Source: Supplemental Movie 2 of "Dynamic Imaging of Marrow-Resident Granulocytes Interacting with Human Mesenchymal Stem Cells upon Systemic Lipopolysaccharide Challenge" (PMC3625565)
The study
The authors infuse fluorescently labelled human mesenchymal stem cells (hMSCs) intravenously into immune-competent mice and use intravital two-photon microscopy to follow them and host myeloid cells in the skull (calvarium) bone marrow, before and after systemic lipopolysaccharide (LPS).

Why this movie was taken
It follows hMSCs and host cells in one marrow area of a live, anaesthetised LysM+/GFP mouse, about 20 h after infusion of 8 million hMSCs. Green: GFP in LysM+ cells, mainly neutrophils and monocytes. Red: CellTracker Orange (CTO) carried in with the hMSCs; it is a dye, so red marks label, not necessarily an intact cell. Magenta is not labelled in the movie; probably the Qtracker-655 vessel dye. Overlapping red and green can look orange or yellow. A title card comes first and states that 100 ng LPS is injected i.v. at t=20 min, marked by a flash. White lines are overlaid cell tracks. Methods give stacks every 30 s; the printed clock ends at 2:20:00 (h:min:s). Scale bar in the last frame 50 µm.

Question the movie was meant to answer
What happens over time to the CTO-labelled material in the marrow, and how do the LysM+ cells near it behave?

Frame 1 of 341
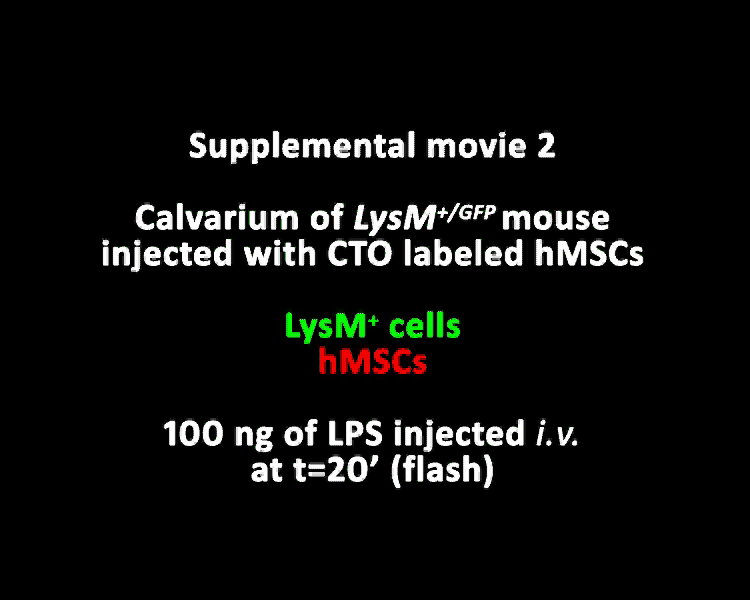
The skull marrow is a blood-forming tissue in which neutrophils and monocytes are made, stored beside thin-walled sinusoids and released into the blood on demand. In the LysM+/GFP mouse these myeloid cells express GFP, so their positions and movements can be followed in the living animal. In other studies most marrow neutrophils are fairly sedentary at rest, while resident macrophages and monocytes sample their surroundings and clear dying cells.

Into this system come human MSCs, large culture-grown cells that, after intravenous infusion, are known to lodge mostly in lung capillaries and largely die within a day or so. By about 20 h, CTO in the marrow could therefore mark intact hMSCs that arrived there, debris carried in blood, or host phagocytes that have eaten hMSC material. Shape, size, motility and overlap with GFP should help separate these.

LPS adds a second test. It activates TLR4 on myeloid and endothelial cells, and systemic LPS is known to mobilise neutrophils, so host cells may change speed or leave, and labelled material may be redistributed.

The card shows no tissue yet; it only sets the design, with 100 ng LPS at 20 min, making the preceding minutes the unstimulated baseline. Its label "hMSCs" is an assignment the movie has still to support.

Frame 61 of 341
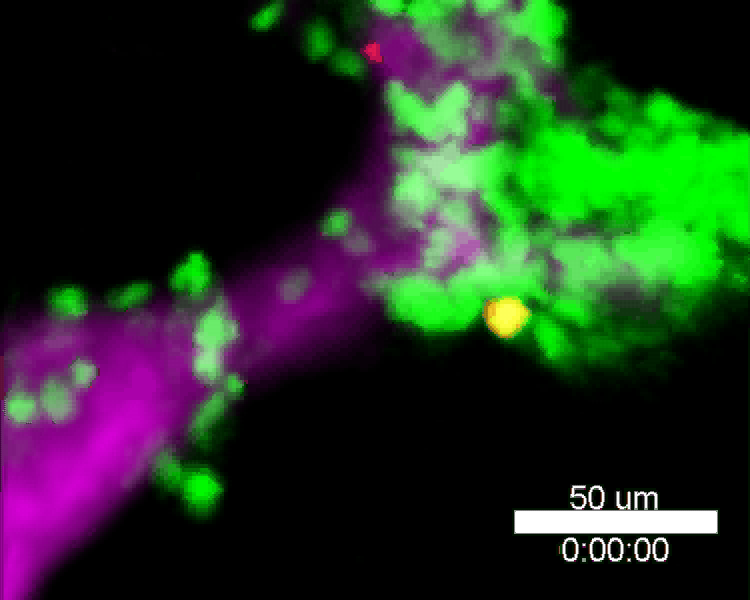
The marrow is at its unstimulated baseline at 0:00:00, with a dense pocket of LysM+ myeloid cells packed around a three-way vessel junction, probably sinusoids filled with Qtracker: a wider vessel narrows into an arm that reaches the pocket, and a side branch runs on through the pocket itself. This fits a marrow store of neutrophils and monocytes with a short route into blood. Other GFP+ cells sit singly along the vessel's narrower arm or overlap its lumen; a projected stack cannot tell whether those are inside it or above it. The surrounding dark areas are probably bone or unlabelled tissue.

CTO is scarce and appears in two forms. One round body about 10 µm across, at the edge of the myeloid pocket, carries both CTO and GFP signal. It matches the neighbouring LysM+ cells in size and is smaller than a typical suspended hMSC (roughly 15–25 µm), so it is probably a host phagocyte that has taken up hMSC material, although close apposition or spectral bleed-through remains possible. The other, a CTO-only speck of about 4 µm at the vessel margin, is too small for an intact hMSC and suggests debris. Motility cannot yet be judged.

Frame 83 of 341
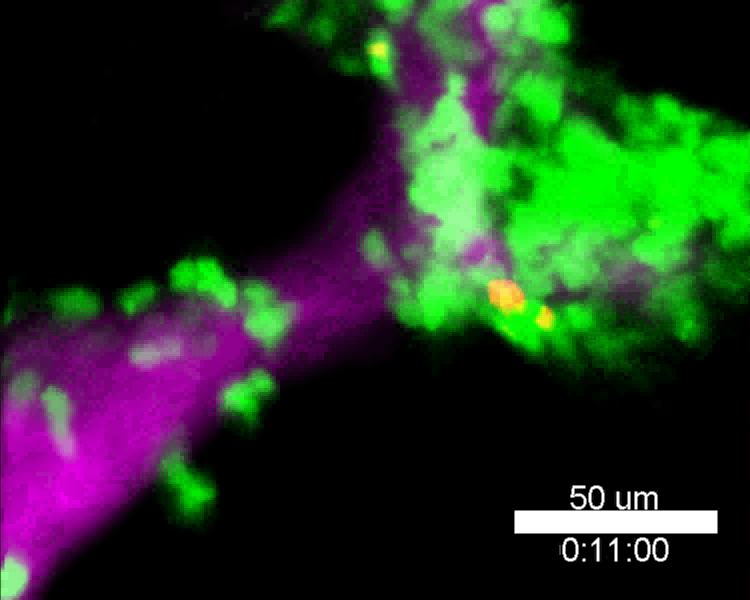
Before any LPS, the marrow's myeloid cells are already handling hMSC-derived label, while most LysM+ cells along the vessel hold their places. The CTO+GFP+ body behaves like a live, amoeboid cell: it is round at first, puts out a projection by 3:30, stretches at both ends by 5:30, and extends a thin curved arm by 7:30. By 8:30 the far end of that arm has come away as a CTO piece about 4 µm across, and at 11:00 GFP signal lies around and between the two. This favours a host phagocyte carrying hMSC material, perhaps with label split between compartments, though shedding by a dying cell or a piece taken by a neighbour is also possible.

The CTO-only speck barely moves until a LysM+ cell arrives beside it at about 8:30; from 10:30 the two overlap. That suggests capture of debris, but contact alone cannot prove engulfment.

LysM+ cells where the narrow arm opens into the wider vessel change shape but stay put over these minutes, and only a few over the wider lumen come and go. This fits other work in which only about 30% of marrow neutrophils move at rest, at about 1.5 µm/min (PMC7683517).

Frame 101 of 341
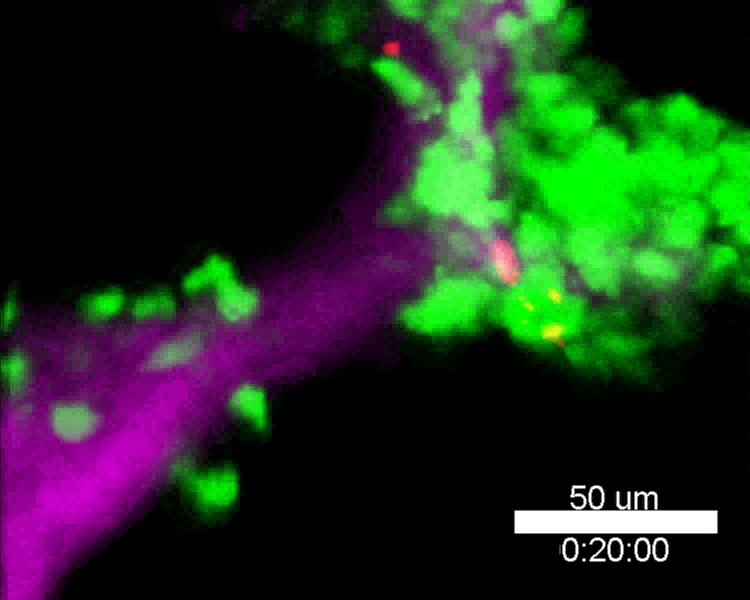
The marrow's LysM+ cells now hold hMSC-derived label as several separate pieces, still before any LPS effect could show. A GFP-bright cell or tight group about 20 µm across contains CTO puncta of 1–4 µm from about 14:00, the pattern expected of phagosomes in a macrophage-like cell. A CTO-rich piece at its outer edge from 12:30 becomes increasingly GFP-overlapping between 17:00 and 20:00, consistent with uptake, though it could be the cell moving over it.

The main CTO body separates from that cell, shifts about 8 µm toward the vessel and keeps changing shape, while losing most of its GFP overlap. My earlier reading of one phagocyte was too simple: much of that GFP probably came from a neighbour, and this body may be a GFP-low host cell or an hMSC remnant being pushed.

The vessel-margin speck was not captured: its LysM+ visitor had moved off it by 12:30 and later stretched along the vessel, leaving CTO behind. Contact therefore does not guarantee clearance.

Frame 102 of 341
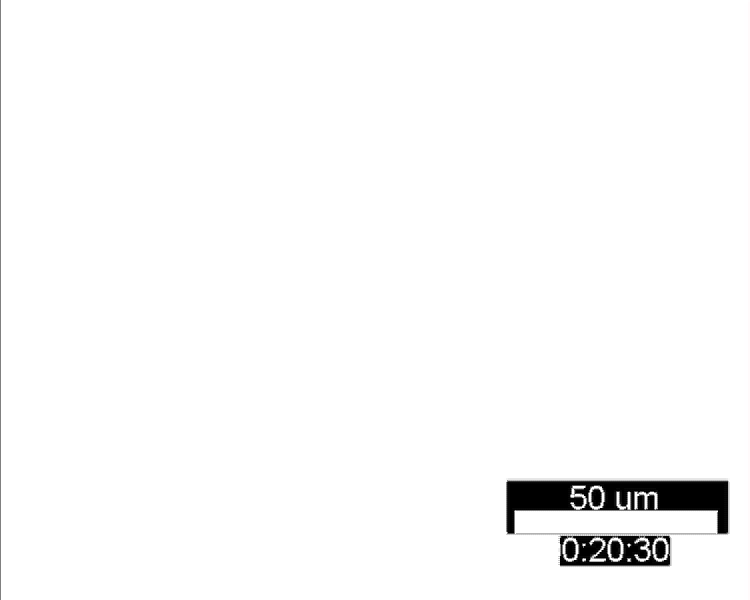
The mouse now receives 100 ng LPS intravenously: the blank flash at 0:20:30 is the authors' injection mark, so it says nothing about the tissue. LPS in the blood should reach these marrow sinusoids within a minute or so. From other work, LBP and CD14 pass it to TLR4/MD-2 on endothelium, monocytes, macrophages and neutrophils. Adhesion and cell shape can change within minutes, whereas newly made cytokines and chemokines such as G-CSF and CXCL1/2, which drive neutrophil release, usually take tens of minutes to hours.

The baseline to compare against is a full pocket and a largely sedentary vessel-side population: LysM+ cells at the mouth of the narrow arm reshaped but kept their places for 20 min, the stretch of arm between them and the pocket was nearly empty, and only the CTO-bearing cells and a few visitors moved clearly. Faster or directed movement, depletion of the myeloid pocket or new displacement of CTO would suggest a response, although without a vehicle injection, handling or slow drift could contribute.

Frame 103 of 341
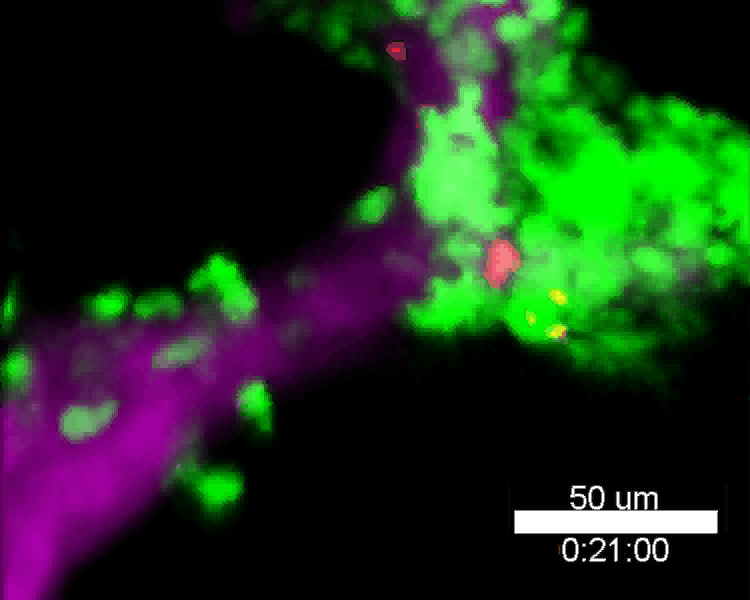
The marrow shows no clear LPS response in this first view of the tissue, about 30 s after the injection mark. That is expected: LPS may already have reached sinusoidal endothelium and LysM+ cells, but TLR4-driven chemokine production and neutrophil release need much longer. The myeloid pocket is still densely packed, and single GFP+ cells remain along the vessel, some rounded and some elongated as at baseline, so there is no sign of mass mobilisation.

The hMSC-derived label also keeps its three forms. The GFP-bright cell or group still holds three separate CTO puncta, consistent with phagosomes. The main CTO body, roughly 8 by 12 µm, sits between the vessel-side LysM+ cells and the pocket; its faint signal from other channels means it is not clearly GFP-free, so a GFP-low phagocyte and an hMSC remnant both remain possible. The vessel-margin speck is still uncleared. This view serves as the starting point for judging later changes.

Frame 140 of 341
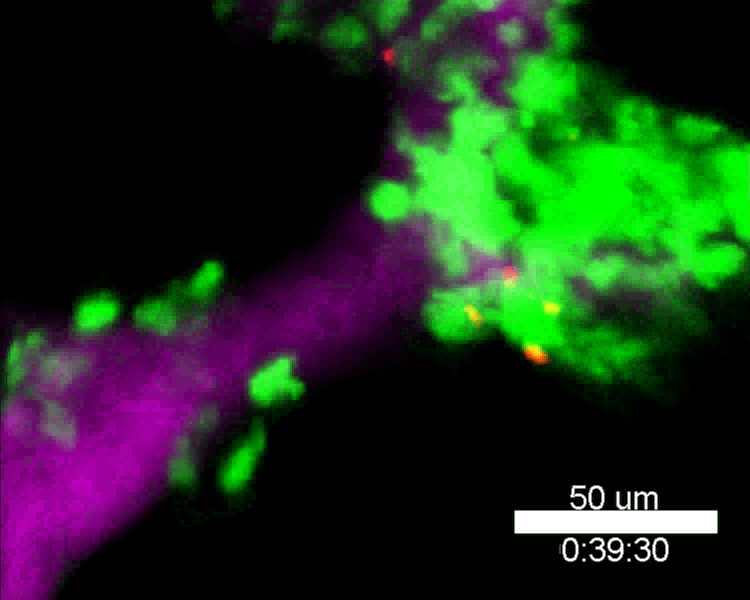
The marrow is breaking up and redistributing its hMSC-derived label among neighbouring LysM+ cells. The main CTO body puts out a short tail at 24:30, and by 25:00 that tail has come away as a separate CTO piece a few micrometres across. The piece lies at the edge of the GFP-bright cell by 27:00 and in the gap beside it at 33:30, and it overlaps the adjacent vessel-side LysM+ cell by about 37:00. This is fragmentation of the body followed by probable handover of the fragment between cells. The body itself overlaps GFP strongly from about 25:00 to 30:00, then shrinks from about 8 by 12 µm to about 4 µm by 39:30. Fragmentation and phagocytosis fit best and weaken the case for an intact hMSC, although movement out of the imaged depth could also shrink the main body.

From about 33:00 some LysM+ cells that had sat at the mouth of the narrow arm since the start leave their places, and rounded ones appear over the vessel, some perhaps adhering inside it. About 13 min after LPS this could be an early response, but the pocket stays packed and a spontaneous move is not excluded. The vessel-margin speck remains uncleared.

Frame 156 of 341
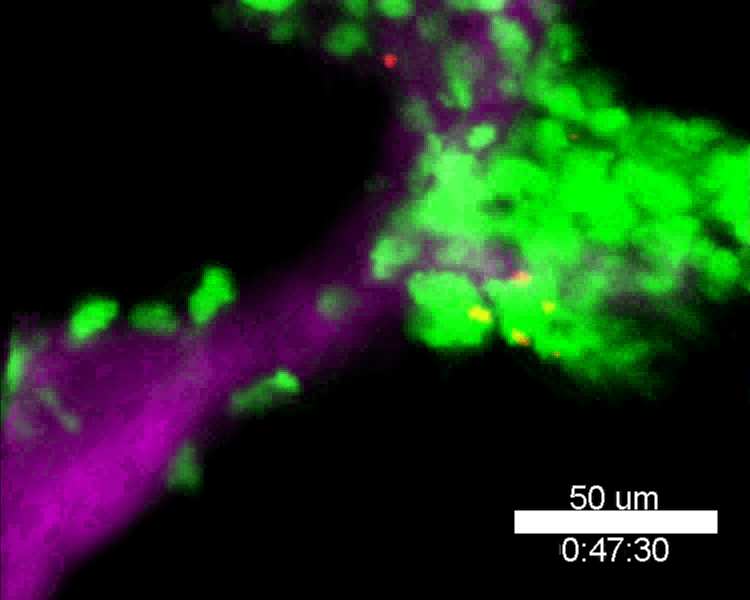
The marrow's LysM+ cells are holding on to hMSC-derived label while they regroup. The CTO piece that reached the vessel-side LysM+ cell stays with it for the full 8 min, strengthening the case for uptake over chance overlap. That cell's GFP area widens from about 15 to 20 µm after neighbouring GFP+ material bridges to it at 45:00–46:00, so cells probably joined it as a cluster. The CTO piece at the outer edge of the GFP-bright cell becomes fully GFP-overlapping by 42:00 and shifts about 5 µm inward, consistent with engulfment, though the cell could have spread over it. The vessel-margin speck is touched again at 43:30 but remains behind.

A LysM+ cell over the lumen moves toward the pocket at roughly 4–5 µm/min after 43:30, if it is the same cell throughout, a speed that fits crawling. The LysM+ mass beside the vessel rounds at 41:00, then loosens, showing more gaps. This could be early LPS-driven rearrangement, but the pocket remains full and baseline traffic could explain it.

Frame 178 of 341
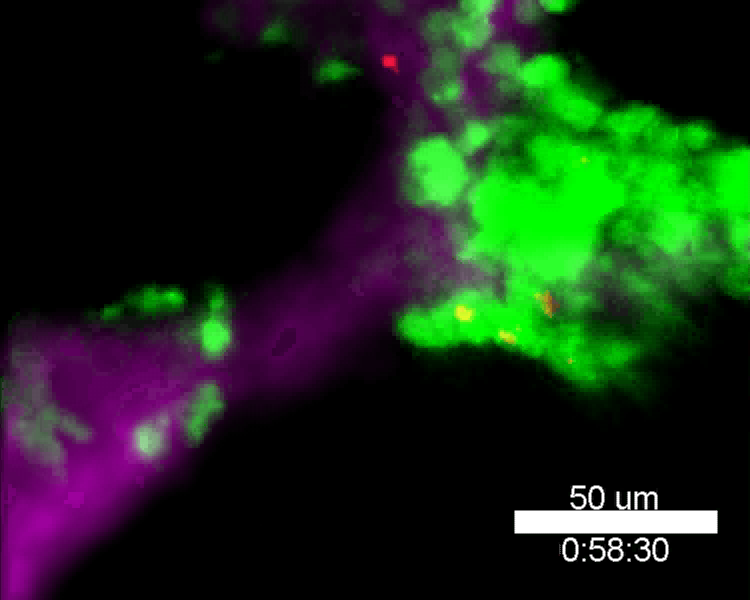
The marrow's vessel-side LysM+ cells are reorganising strongly about 38 min after LPS. The broad mass over the vessel extends irregular projections at 51:00, breaks apart by 55:00 and leaves one compact group about 15 µm across, exposing lumen where cells had been. Cells also leave the narrower vessel arm after 49:30, perhaps by detaching into blood or moving out of depth. Neutrophil mobilisation could explain this, since chemokine signalling has had time to begin, but the main pocket remains dense and regrouping toward it is equally possible.

The hMSC-derived label stays with its carriers: the rounded vessel-side cluster flattens into a band against the GFP-bright group, yet keeps its CTO piece, supporting internalisation. The main CTO body moves about 9 µm deeper and meets a neighbouring punctum from 51:00; by 58:30 they look like one irregular piece. My picture of steady fragmentation was therefore too simple, because pieces also converge, perhaps inside one phagocyte. The vessel-margin speck persists.

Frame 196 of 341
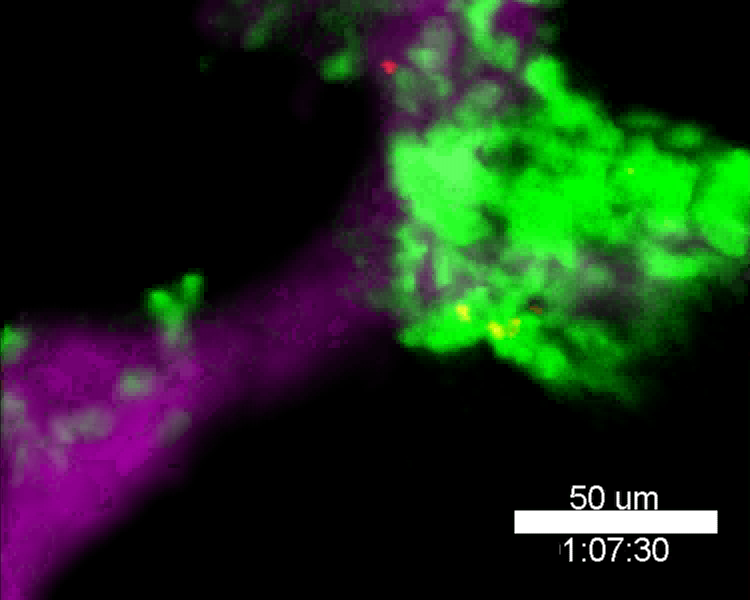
LysM+ cells are gathering again at the vessel beside the pocket, about 47 min after LPS. The compact group there grows from about 15 to 25 µm across, and from 1:04:30 dimmer GFP+ cells fill much of the lumen exposed earlier. This favours local regrouping over net departure. The pocket's dense centre meanwhile shows more gaps, so it may supply some of these cells. LPS-driven integrin adhesion or chemoattractant signalling could hold them there, but ordinary regrouping is not excluded. A rounded cell seen at the vessel edge only at 1:01:30 probably paused briefly in passing.

The merged CTO body did not persist: it shrinks to a faint remnant by 1:04:30. The punctum at the marrow's outer edge, GFP-overlapped at 1:02:00, becomes CTO-only at 1:02:30 as LysM+ material draws off it, stretches at 1:03:00–1:03:30 and divides in two by 1:04:00; by 1:07:30 both pieces overlap GFP again. Handling or tearing of debris between phagocytes, or splitting of a phagosome, fits this, though movement in depth could contribute. The vessel-side cluster keeps its CTO piece, and the vessel-margin speck remains uncleared.

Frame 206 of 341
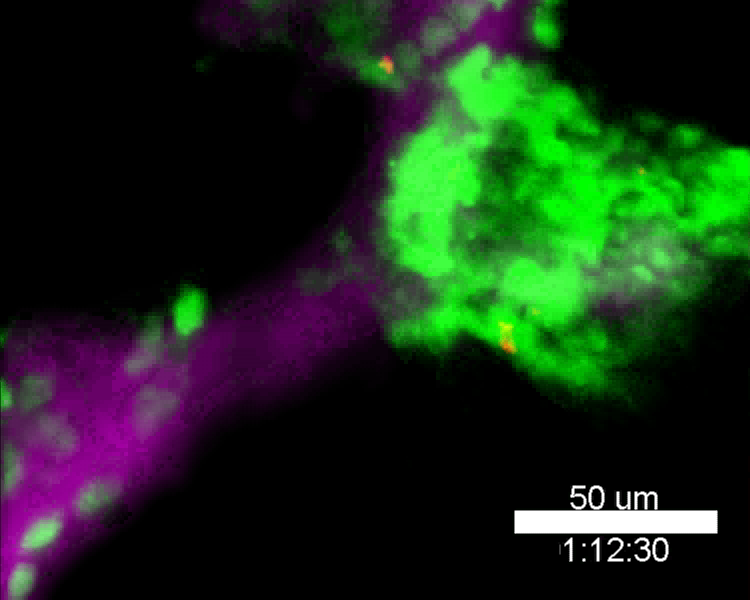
LysM+ cells are sorting into several compact clusters about 50 min after LPS, while traffic in the vessel begins to quicken. The vessel-side group stretches along the vessel to about 35 by 20 µm after 1:10:00, a second group 15–20 µm across condenses beside the CTO puncta, and a third forms at the pocket's upper vessel edge by 1:12:30. The space between them dims, so the clusters probably draw in nearby cells. This resembles neutrophil swarming, which in other tissues is self-organised by LTB4 (PMC7372224), but nothing here identifies the signal.

In the narrow arm, LysM+ cells now appear for only one or two 30 s stacks, where earlier ones sat or crept for minutes. Several in the wider arm lie elongated along the vessel axis, fitting crawling on endothelium. A change in traffic at this delay after LPS is what chemokine-driven mobilisation would predict.

The vessel-side CTO piece appears to move about 10 µm inward and by 1:12:30 abuts another punctum, consistent with transport by a moving phagocyte. The vessel-margin speck overlaps GFP from 1:11:00 as LysM+ cells reach it; earlier failed contacts make engulfment uncertain.

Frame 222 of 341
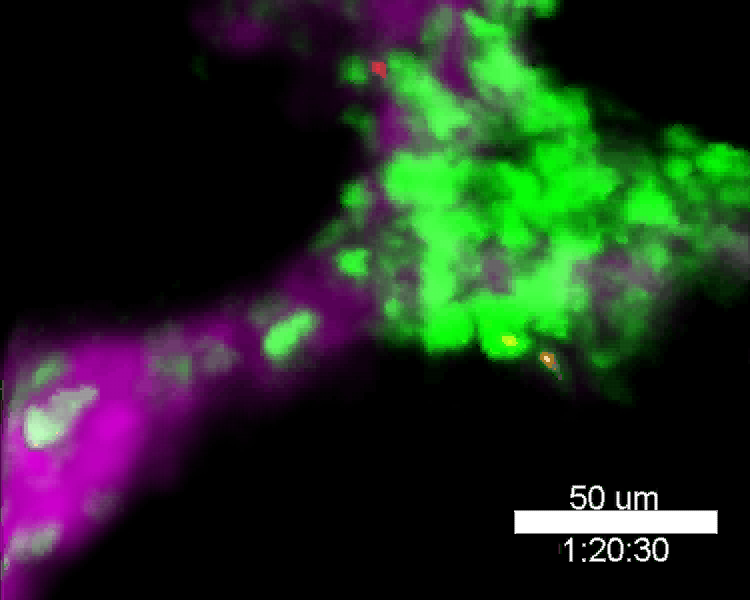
LysM+ cells are leaving their clusters and moving out along the vessel about an hour after LPS. The vessel-side group stays compact until about 1:18:00, then opens into irregular pieces. The pocket's GFP signal, steady within about 10% for the first hour, is now about a quarter below its pre-LPS level, while LysM+ cells cover about a quarter of the narrow arm, which was nearly empty at 1:00:00. Individual cells there change place too much between stacks to follow surely, but the pattern as a whole shifts away from the pocket toward the wider vessel by roughly 9 µm per 30 s (about 18 µm/min). That is far slower than blood flow, so these cells are probably crawling or slowly rolling on endothelium. Depletion of the store together with outward traffic fits mobilisation, plausibly driven by LPS.

Two CTO puncta, close together in GFP-rich material until 1:16:30, end about 10 µm apart. One sits inside a rounded LysM+ cell, consistent with a phagosome; the other lies outside it with little GFP around it, suggesting a GFP-low carrier, released debris or separate carriers all along.

The vessel-margin speck is CTO-only again by 1:15:00, so its earlier GFP overlap was not lasting uptake.

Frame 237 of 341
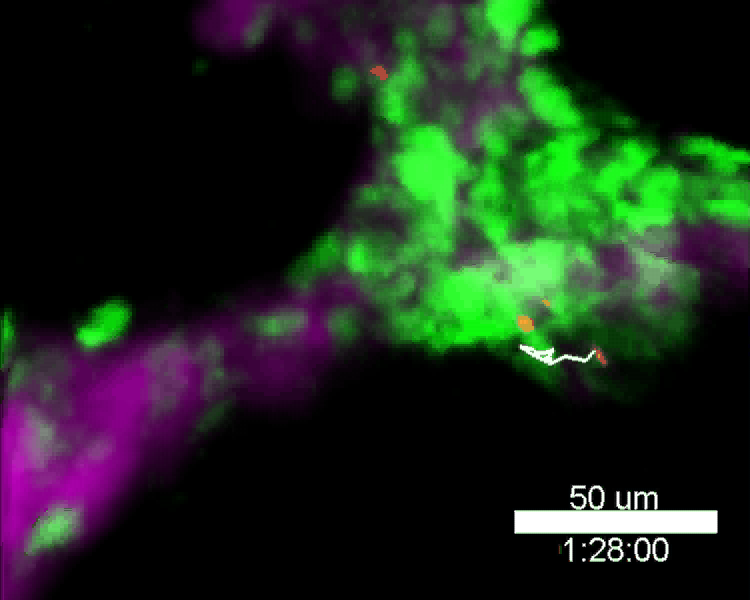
LysM+ cells now stream from the pocket along the narrow arm into the wider vessel, a bit over an hour after LPS. Successive cells advance outward by about 10–15 µm between 30 s stacks (20–30 µm/min), often elongated or trailing processes, and the pocket loosens further, its GFP signal down by more than a quarter from baseline. This is net movement out of the myeloid store along the vessel, as expected of LPS-driven mobilisation; that the cells enter flowing blood is not shown.

The outer CTO piece is also being transported. It approaches the punctum-bearing LysM+ cell by 1:25:30, then reverses and moves about 20 µm away along the marrow edge by 1:28:00, as the authors' track shows. Roughly 8 µm/min with a sharp reversal fits amoeboid migration better than drift or free debris, so it probably rides in a GFP-low phagocyte. A motile hMSC fragment or a push from unlabelled neighbours is less likely but not excluded.

The neighbouring LysM+ cell keeps its CTO punctum while rounding up at 1:24:00–1:27:00, supporting internalisation. By 1:28:00 a smaller piece lies beside that punctum, consistent with phagosome splitting or a piece moving into view. LysM+ cells overlap the vessel-margin speck from about 1:21:00 to 1:27:30, one lying along it, then leave it behind.

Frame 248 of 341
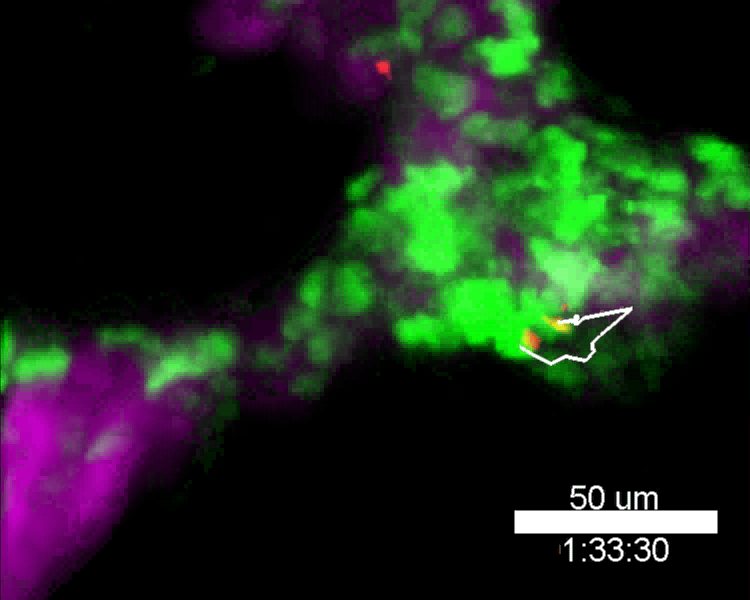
The outer CTO piece loops back toward the LysM+ cell it had left, so its transport is a stop-and-go excursion and not a departure. It jumps about 13 µm inward between 1:29:00 and 1:30:00, mostly in the last 30 s, is not seen at 1:30:30, lies about 11 µm back by 1:31:00, then slows to roughly 3 µm/min. Bursts and turns like this fit carriage by an amoeboid phagocyte, although the jump and the gap could join two different pieces into one track. By 1:32:30 the piece overlaps GFP and by 1:33:30 it is stretched, about 7 µm from the other punctum. Its carrier may therefore not be as GFP-low as I suggested, or a LysM+ cell has now taken it up or moved over it. The other punctum stays with its LysM+ cell.

In the vessel, the outward stream of LysM+ cells continues: they cover about a third of the narrow arm and pass on toward the wider vessel, where elongated cells lie along its upper margin by 1:33:30, consistent with adhesion and crawling. The pocket that feeds them is down to about two thirds of its baseline GFP. Neither sign was present before LPS. LysM+ cells touch the vessel-margin speck around 1:31:00–1:31:30 and again leave it uncleared.

